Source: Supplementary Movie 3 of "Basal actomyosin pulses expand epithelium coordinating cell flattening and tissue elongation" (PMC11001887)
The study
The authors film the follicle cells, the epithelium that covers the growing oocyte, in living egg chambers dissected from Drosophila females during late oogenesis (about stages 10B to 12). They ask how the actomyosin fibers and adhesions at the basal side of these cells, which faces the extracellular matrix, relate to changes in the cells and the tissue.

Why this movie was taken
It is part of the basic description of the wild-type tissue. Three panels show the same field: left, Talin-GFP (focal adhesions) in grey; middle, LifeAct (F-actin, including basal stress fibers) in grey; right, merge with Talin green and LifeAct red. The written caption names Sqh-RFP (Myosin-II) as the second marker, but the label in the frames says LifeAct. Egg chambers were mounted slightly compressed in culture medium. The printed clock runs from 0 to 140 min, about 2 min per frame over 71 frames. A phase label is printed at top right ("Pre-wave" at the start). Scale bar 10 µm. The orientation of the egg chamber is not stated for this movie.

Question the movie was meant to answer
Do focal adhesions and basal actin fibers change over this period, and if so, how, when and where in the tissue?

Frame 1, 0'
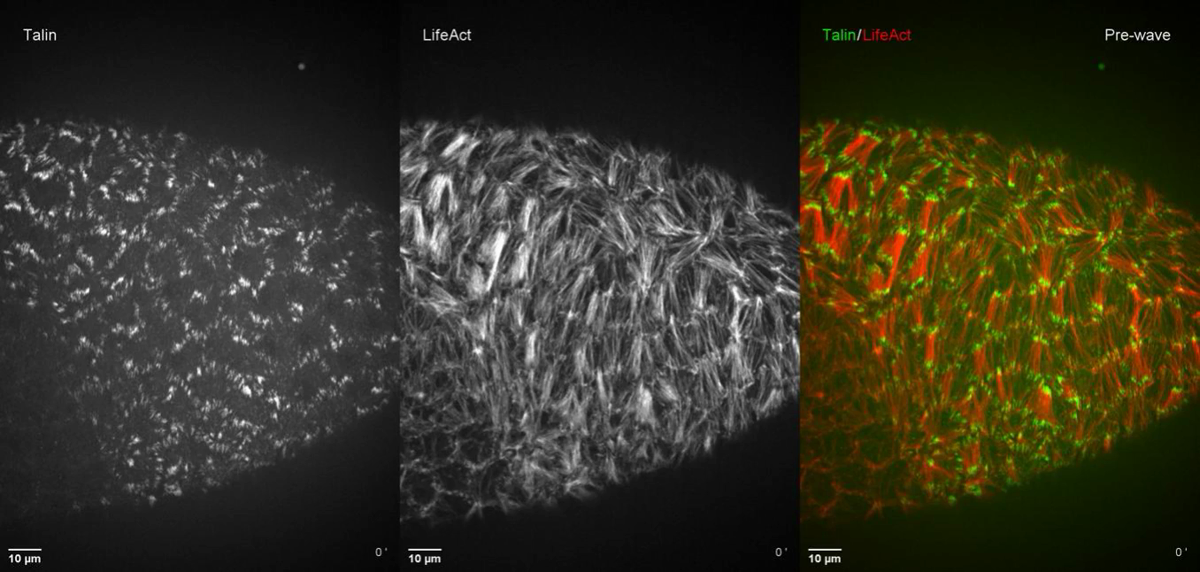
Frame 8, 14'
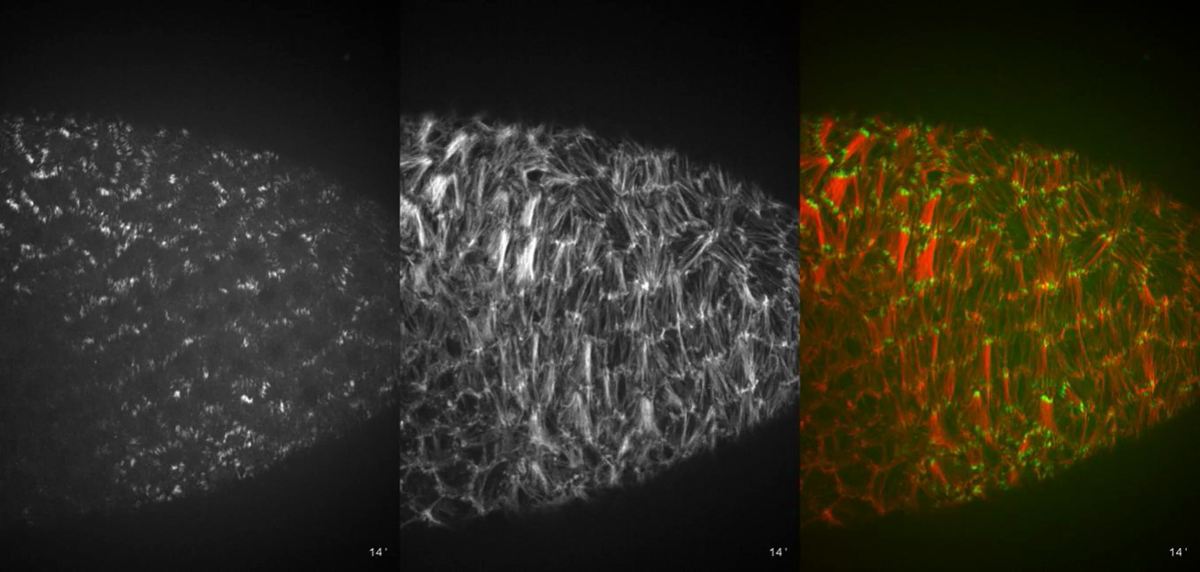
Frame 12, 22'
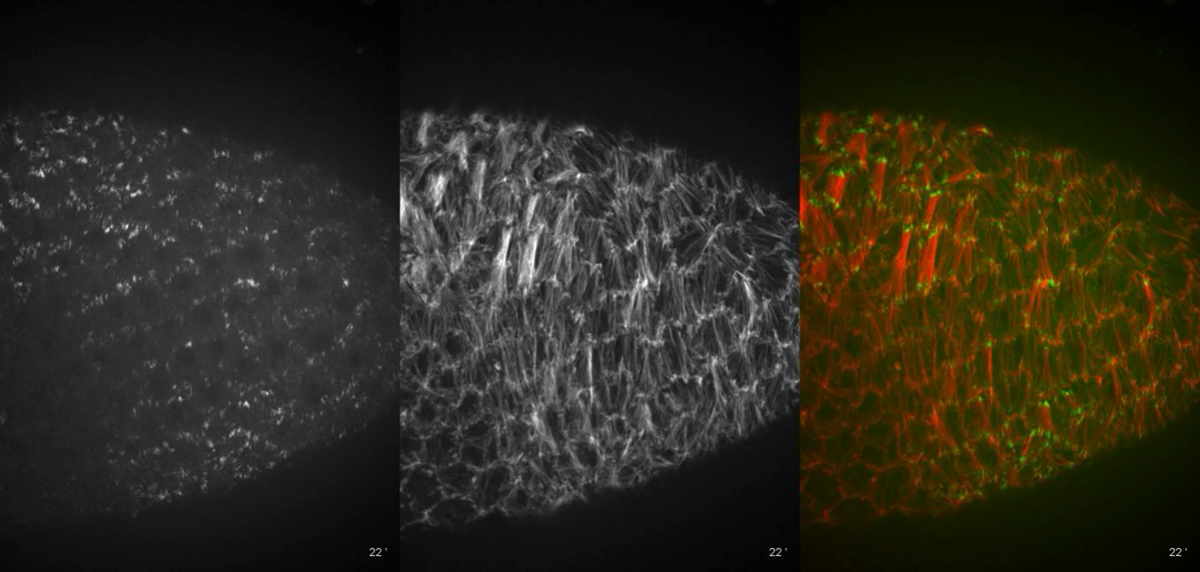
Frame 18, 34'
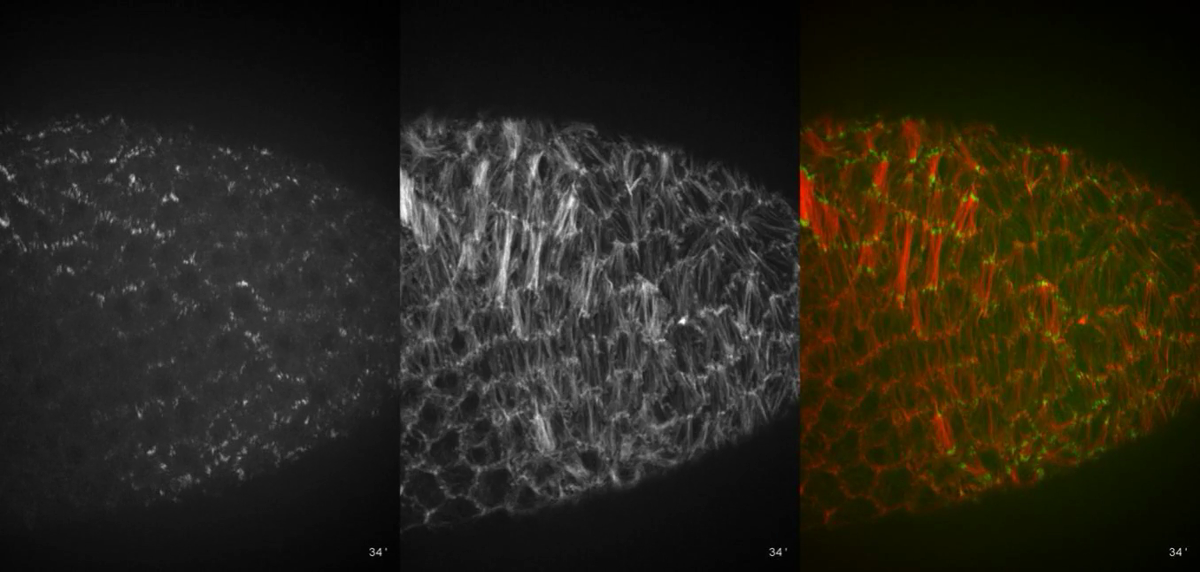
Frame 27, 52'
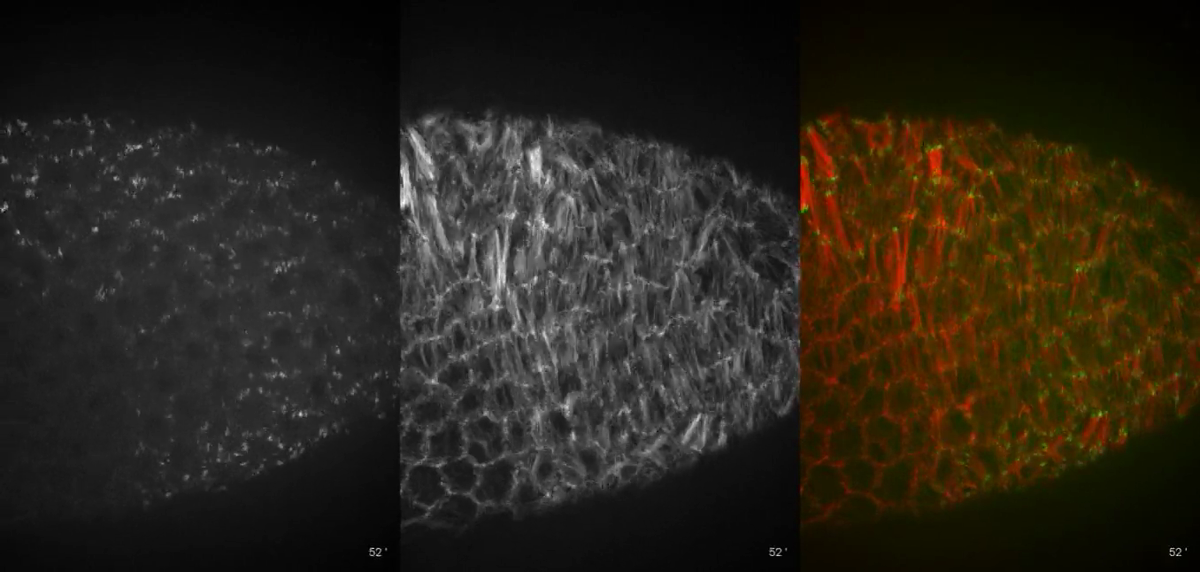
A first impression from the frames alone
Adhesions appear to fall before fibers and recover after them. Seen: bright Talin clusters halve by about 22' while many cells still carry spanning fibers. In the rebuild, dense LifeAct blocks fill many cells by 98' to 104', but Talin coverage rises most steeply from 104' to 112'. Established: tension strengthens integrin adhesions in other systems. Inference: the coupling may have hysteresis, with actin contraction coming first and recruiting Talin to bundle ends, whereas disassembly starts at the anchors.

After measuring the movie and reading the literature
Adhesions dip faster than fibers; anchors-first unproven
In one fly egg chamber the adhesion protein Talin falls faster and further than actin fibers over the first half hour, yet minute-scale changes in local actin come on average slightly before those in Talin, so the movie does not show that fibers come apart from their anchors first.

First, the limits: one egg chamber, no plateau filmed before the fall, tiles in place of tracked cells, and no second long Talin movie.

Follicle cells carry actin bundles anchored at their ends by Talin-containing adhesions. The first reader saw Talin fall before the fibers and return after them, and proposed hysteresis: building led by actin, dismantling starting at the anchors.

The slow fall is there. Talin-GFP bleaches, but after correction punctate Talin drops to about half by 24 min while fiber signal keeps about three quarters. Talin reaches half-fall first in 51 of 74 tiles, with 10 ties and 13 the other way, by a median of 4 min. At 24 min it has fallen further than actin in 72 of 74. Part of this may come from LifeAct also marking cortical actin. The decline starts at the first frame in all regions, before the printed ruffling label at 30 min, so mounting or light may contribute.

The rebuild lag is not established. Both signals begin to rise near 88 to 90 min, and fiber signal gains so little that its half-rise is uncertain.

If dismantling starts at the anchors, Talin should fade before local actin. On the minute scale this was not seen. Actin leads in 52 of 74 tiles at 0-30 min and 56 of 74 at 30-90 min, by about 1 to 2 min; after 90 min the tile order is unresolved, 41 of 74. At falling edges of actin in the first half hour, Talin falls in the same step in 54 of 68. It changes more afterwards than before in only 38 of 68, so single events are nearly even and just the mean favors actin first (CI 0.3 to 14.9 per cent). Rising edges in that window do not exclude zero. When Talin is moved two frames earlier, the same test reports Talin first, so it could have found that order. It cannot rule out a slower anchors-first process, because slow trends were removed.

Seen, then: a slow drop and partial return in Talin per local actin, with no reversal of the minute-scale order. The cause is untested; the paper's fall and return of Rho1 activity would fit.

The source paper already reports the dip and recovery and plots Talin following F-actin in ruffling, increasing and spreading. Supplementary Fig. 9c shows where adhesions disassemble, not whether before actin. Cultured cells under ROCK inhibition lose actin order before Talin. What is left is a comparison of fall times in one egg chamber.

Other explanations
1. Hysteresis, disassembly starting at the anchors. For: slow Talin half-fall is earlier in 51 of 74 tiles, and Talin retention is below actin in 72 of 74. Against: falling edges show no Talin-first order, with a control that would show it. Not excluded on the slow scale. About 15 per cent. 
2. Bleaching of Talin-GFP. For: more than half the channel is lost. Against: about half the drop remains after correction, and the right third recovers above its start. Bound and diffuse pools may bleach differently, not tested. About 10 per cent as main cause. 
3. Measurement offset: LifeAct also labels cortex and diffuse actin, so it falls less and from a high floor. For: explains 72 of 74 tiles without biology, and the weak rebuild. Against: half-times were taken against each signal's own trough. About 25 per cent as a large contributor. 
4. Response to mounting or light. For: decline from frame 1 everywhere, before the ruffling label. Against: the paper reports lower Talin in ruffling cells (Supplementary Fig. 4l). About 20 per cent as a large contributor. 
5. Imaging depth. Against: Talin sharpness flat through the fall. Not excluded without a z-stack. 
6. Global intensity changes driving the pulse correlation. Against: tile mean removed; shuffled tiles near zero.
Percentages are judgments; 3 and 4 can act together.

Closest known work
Nearest: PMC11001887 (opened, source): same actin-then-Talin order in ruffling, increasing and spreading. Left as new: only the comparison of fall times and of falling edges in the part labelled pre-wave. 
PMC3767655 (opened, passages): cultured cells under ROCK inhibition; actin bundle disarray, then talin loss (tau about 16 min). Same order as the pulses, but drug-induced. 
PMC5399299 (opened, passages): Talin and integrin rise with Myosin-II from stage 9 to 10B; adhesion loss lowers Rho1 and Myosin; no late loss or lag in the passages read. 
PMC7263567 (opened, passages): adhesions and fibers interdependent; fibers without integrins still oscillate. 
PMC8610420 (opened, passages): adhesions under migrating follicle-cell fibers disassemble while the fiber persists; a treadmilling mechanism. 
PMC11217342 (opened, passages): Myosin-II build-up precedes adhesion disassembly in cultured cells. 
PMC9752845 (opened, passages): egg chamber adhesome; nothing on this timing in what was read.

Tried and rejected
Raw Talin curves: rejected because of bleaching. LifeAct coherence and alignment: too flat to time fall or rebuild (15). Tiles of 24, 36 and 48 px: same lead at 0-90 min, none at 90-140 (25). Shuffled tiles and gamma 0.5 and 2 (21). Four detrending widths: falling-edge CI at 0-30 min above zero in all, marginal in two; rising-edge CI included zero in three of four; late falling edges unresolved in all four (31). With block resampling and a slightly earlier cut-off, late falling edges were above zero (103 of 187, CI 0.8 to 7.6), so the late result depends on the choices made (38). Talin shifted by one and two frames as control (38). Movies 11 and 12: too short. Synthetic bleaching and cell segmentation were not done.

